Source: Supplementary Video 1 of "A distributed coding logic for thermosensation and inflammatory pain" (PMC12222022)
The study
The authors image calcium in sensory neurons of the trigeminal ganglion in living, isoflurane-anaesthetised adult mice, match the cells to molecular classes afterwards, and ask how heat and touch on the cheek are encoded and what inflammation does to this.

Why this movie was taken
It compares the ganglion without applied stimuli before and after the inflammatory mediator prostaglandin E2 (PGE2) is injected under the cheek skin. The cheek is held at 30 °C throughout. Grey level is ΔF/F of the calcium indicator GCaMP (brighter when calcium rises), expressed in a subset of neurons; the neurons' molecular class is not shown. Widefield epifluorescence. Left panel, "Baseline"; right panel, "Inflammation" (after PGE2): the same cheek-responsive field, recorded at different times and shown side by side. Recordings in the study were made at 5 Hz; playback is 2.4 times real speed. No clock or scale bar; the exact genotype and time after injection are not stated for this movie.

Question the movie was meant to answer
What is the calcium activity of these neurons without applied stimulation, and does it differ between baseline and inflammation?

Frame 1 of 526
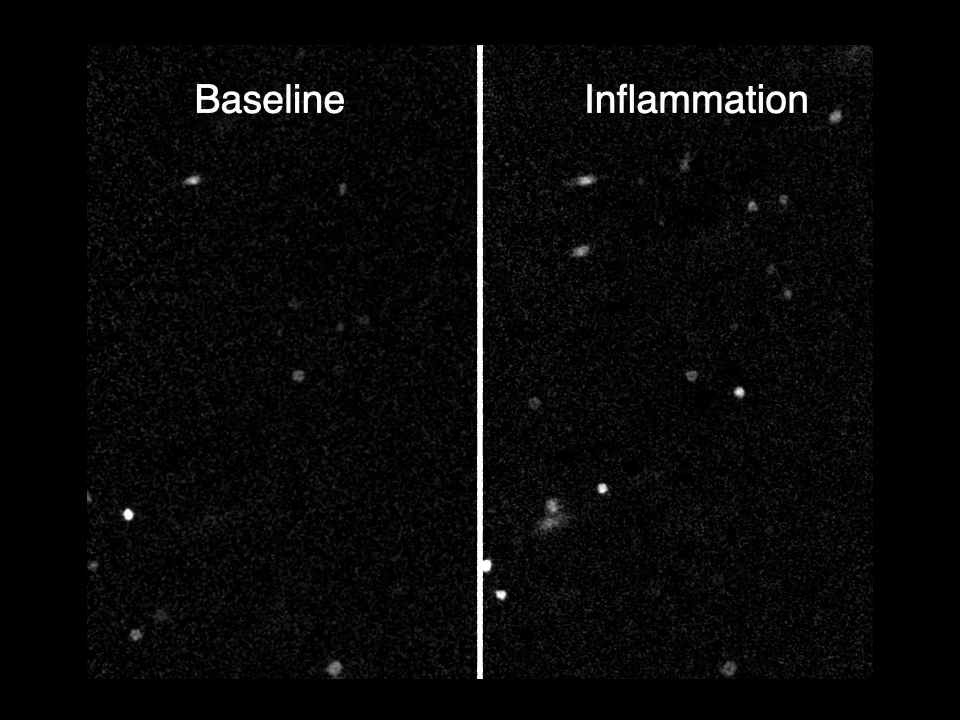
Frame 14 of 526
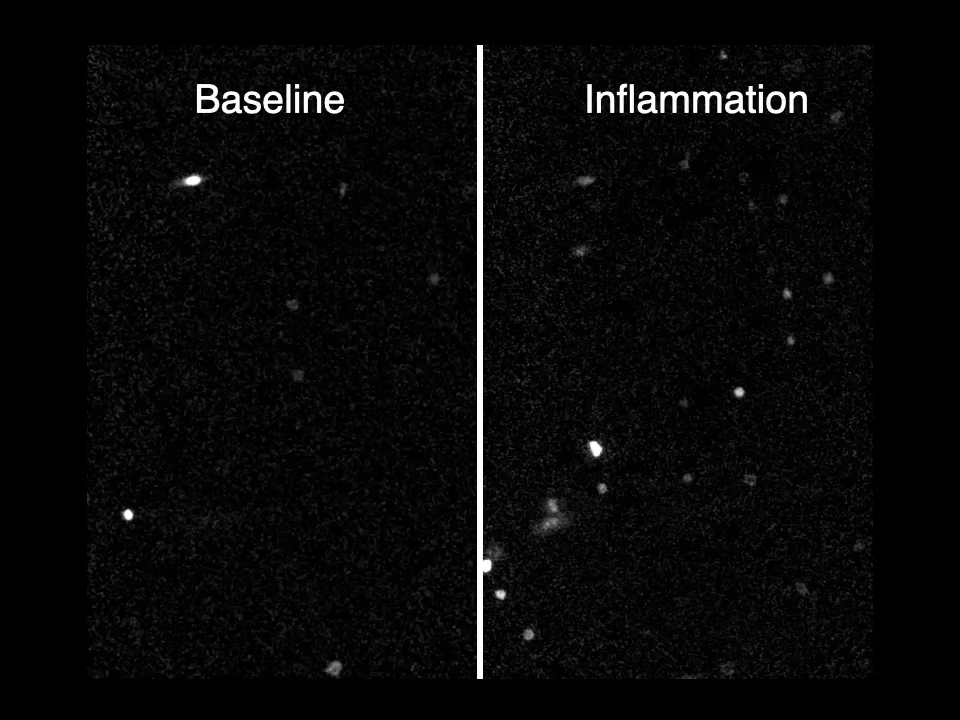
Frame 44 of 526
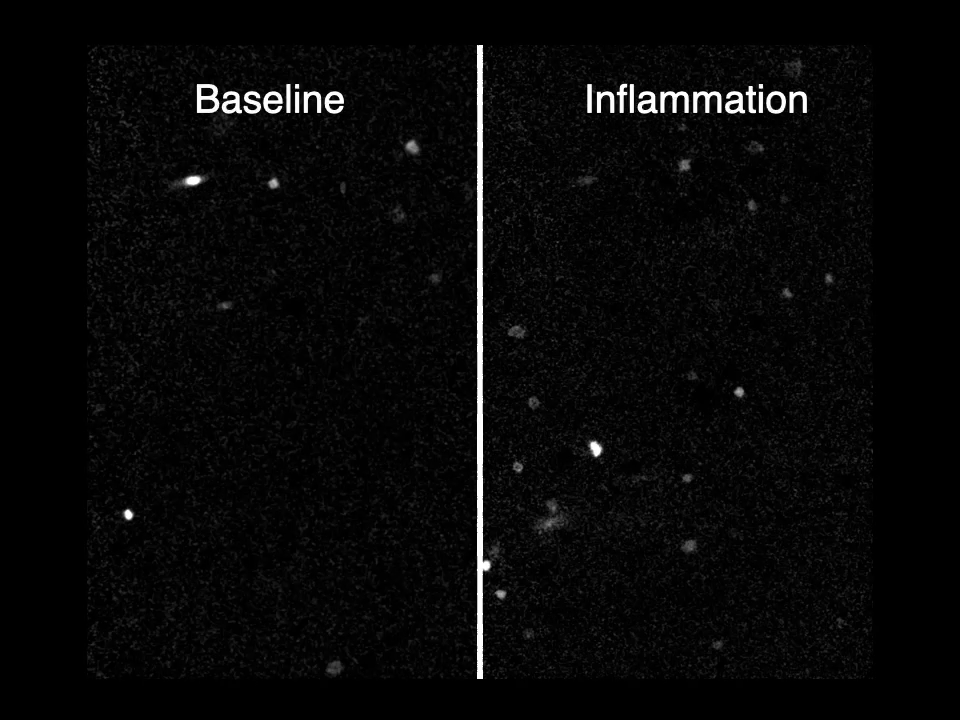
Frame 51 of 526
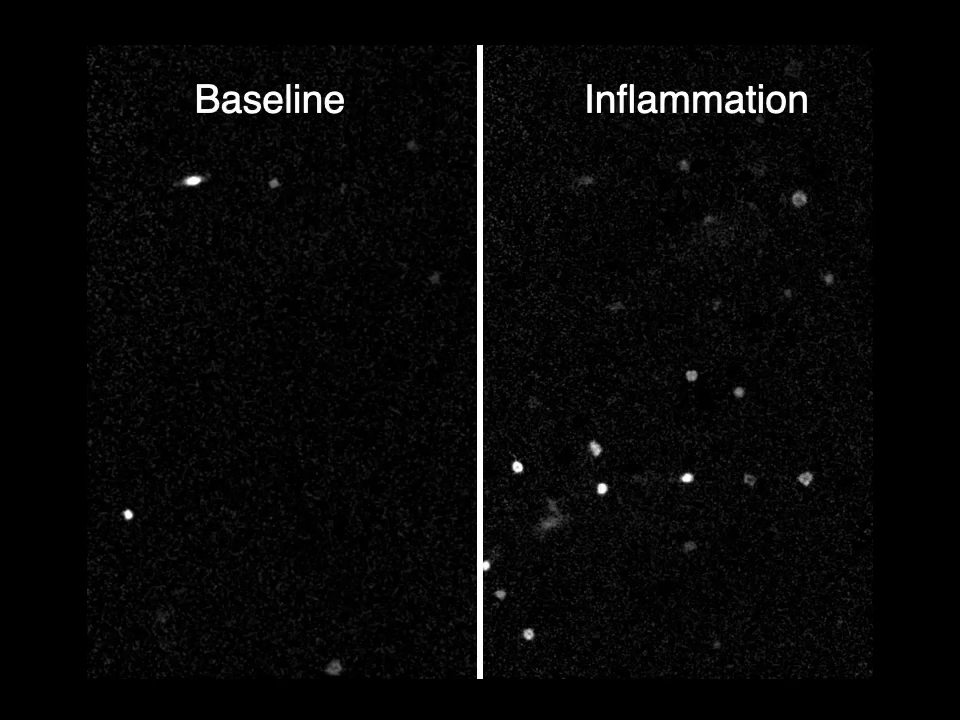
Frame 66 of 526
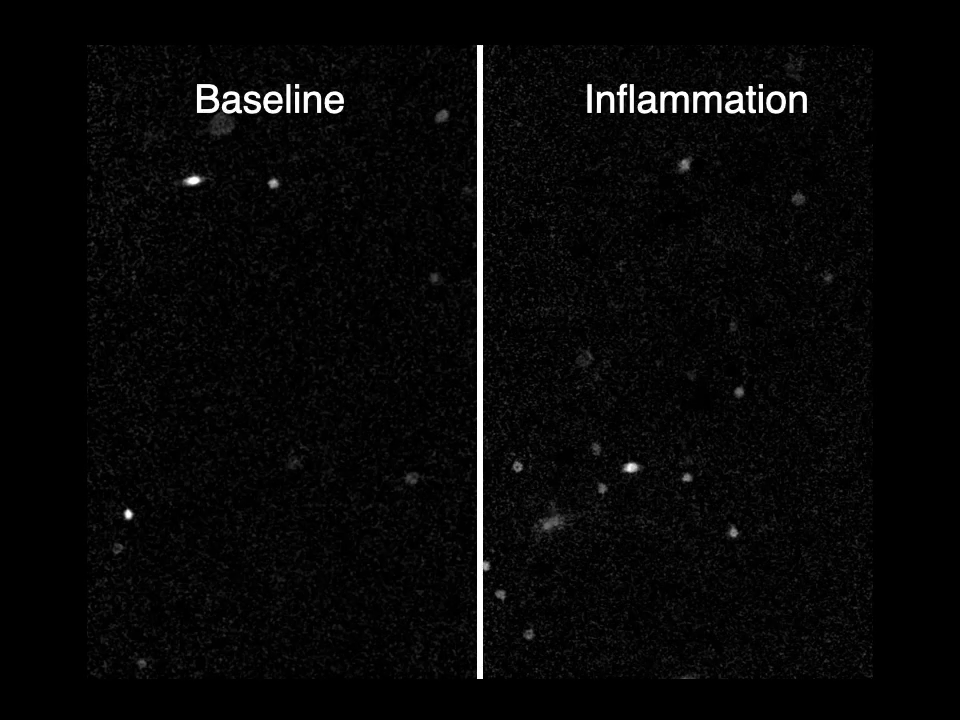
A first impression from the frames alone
More neurons are active at once after PGE2 with no applied stimulus, but baseline is never simply 'off'. Seen: after PGE2 more neurons are lit than at baseline in practically every image (counts in my notes: about 16 against 5 on average, about 100 against 50 cells over 30 s). The gap holds during lulls and when the most intense baseline cells match the PGE2 ones. Established: PGE2 sensitises nociceptor endings. Inference: the main change is wider participation and longer activity in selected cells, i.e. ongoing drive at 30 °C, not a uniform gain increase. This is one field recorded sequentially without a vehicle, so PGE2 causation is unproven.

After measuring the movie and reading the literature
More neurons fire unprompted after PGE2 injection
In this one recorded field about three times as many face-sensing neurons are lit at any moment after the inflammatory mediator PGE2 as before it, although some are active even before; this is the result the movie was made to show.

In the single field shown, more trigeminal neurons are active at once after PGE2 than before, with no applied stimulus. What cannot be tested here should come first: there is one mouse, no vehicle recording and no class label, so neither PGE2 as the cause nor nociceptor identity follows from the movie.

The file holds 150 distinct images, 30 s of recording, and replays from frame 375. Among 127 cell positions aligned between panels, 18.8 on average were above threshold after PGE2 against 6.5 at baseline, and PGE2 was ahead in all 150 images. Over 30 s, 98 against 47 cells were active; 65 only after PGE2, 14 only at baseline, 33 in both. The gap held in every third of the recording. 'Never off' depends on the threshold: the baseline minimum is two cells at the lower threshold and zero at the higher.

The inference of wider participation and longer activity is borne out. Participation accounts for 61-71% of the log rise in active time, and longer activity per active cell for the rest; of 33 shared cells, 28 were active longer and four shorter. Uniform gain alone fails, because baseline would need four- to six-fold amplification and its noise would then far exceed the PGE2 noise. But 'not gain' should be softened. Event size rose in 30 of 43 shared cells, and 22 against 7 cells approach clipping, so the rise is underestimated. Restricting to cells with baseline events, PGE2 was ahead in 118 of 150 images, with 36 cells up and 18 down, so the increase is not universal. Cell width did not differ in 18 matched cells, which speaks against a focus change.

The paper supplies the missing replication: eight mice, a rise in Aδ-NOC, PEP, NP3 and NP2A, and little change in touch receptors. I found PBS controls for behaviour only, and imaging was not randomised, so injection or time effects remain a minor rival. The reporting summary also excludes cells not responsive to cheek stimulation; the movie may therefore show cells that the plots omit.

The result is the paper's own. The text cites this video for it, and Fig. 3c and Extended Data Fig. 5a plot it with non-zero baselines. Earlier work showed PGE2 unmasking unresponsive DRG neurons (PMC5106201) and inflammation-driven spontaneous activity with some in controls (PMC11017743). The only remainder is the split between participation and time per cell, a detail from one field.

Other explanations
1. Uniform gain or display scaling as the sole cause (under 3%). Baseline must be multiplied 4-6-fold to match (14.9 at 4x, 23.3 at 6x, target 18.8); blank-ROI SD would become 9-14 against 2.4, while unscaled SDs already match, 2.27 and 2.43. A modest scale difference on top is not excluded.
2. Noise or compression (under 1%): blank ROIs almost silent.
3. Different field or focus (about 3%). Against: 37 of 59 cells match; in 18 unclipped matched cells width is 9.3 against 9.8 px, p = 0.67. For: 22 baseline cells unmatched, 14 active only at baseline.
4. Injection, swelling, earlier pinch and heat, anaesthesia or elapsed time instead of PGE2 (10-15%). For: sequential design, pinch and heat precede the injection in regime C, PBS controls found only for behaviour, calcium imaging not randomised. Against: class selectivity, similar DRG rise.
5. A few very active cells (under 3%): gap persists after dropping the top 20 of each panel, 10.9 against 1.8.
6. ROI choice favouring the PGE2 panel (under 3%). ROIs were pooled, but restricting to the 57 cells with baseline events, a choice that favours baseline, still gives 6.0 against 9.3 concurrent; PGE2 is higher in only 118/150 images there, 36 cells up and 18 down.
7. Synchronous bursts (under 5%): count variance lies within the circular-shift null.

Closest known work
Nearest: PMC12222022 (source, opened) reports this result by class in eight mice, as summed amplitude; nothing of substance is left as new.
PMC5106201 (passages opened): GCaMP DRG in vivo before and 10 min after intraplantar PGE2; 36 of 75 neurons previously unresponsive became responsive, and responses were augmented. Same mediator and recruitment; differs in scoring stimulus-evoked responses, in DRG.
PMC11017743 (passages opened): GCaMP6s L4 DRG, CFA and arthritis; spontaneous activity blocked by lidocaine on the nerve, 7.9% of neurons active in saline controls. Same phenomenon with non-zero baseline; different ganglion, model and time scale.
PMC5117853 (passages opened): inflammatory soup including PGE2 with vehicle controls; changes in mechanical sensitivity and rare silent afferents. Different outcome.
Left over: only the split into participation and time per cell, in one field.

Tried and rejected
Rejected as sole causes: display gain, noise, a few dominant cells, synchrony, field mismatch, focus and ROI choice.
Withdrawn: my first wording that event size barely changes. Pooled medians (35.6 and 40.1) hid a paired rise (30 of 43 cells), and peaks among active cells rise from 56 to 90 at threshold 12 (p = 0.035) though not significantly at threshold 20 (81 to 105, p = 0.23).
Weak or against: events per active cell 2.8 against 3.6, p = 0.07, so a higher rate per active cell is not established from all active cells, although 27 of 43 shared cells have more events and 6 fewer. 20 of 57 baseline-active cells have lower mean signal after PGE2.
Not used: Spearman rho 0.01 for cell identity (ROIs selected for activity; recording halves also correlate poorly). Literature searches; an isoflurane search gave nothing relevant.

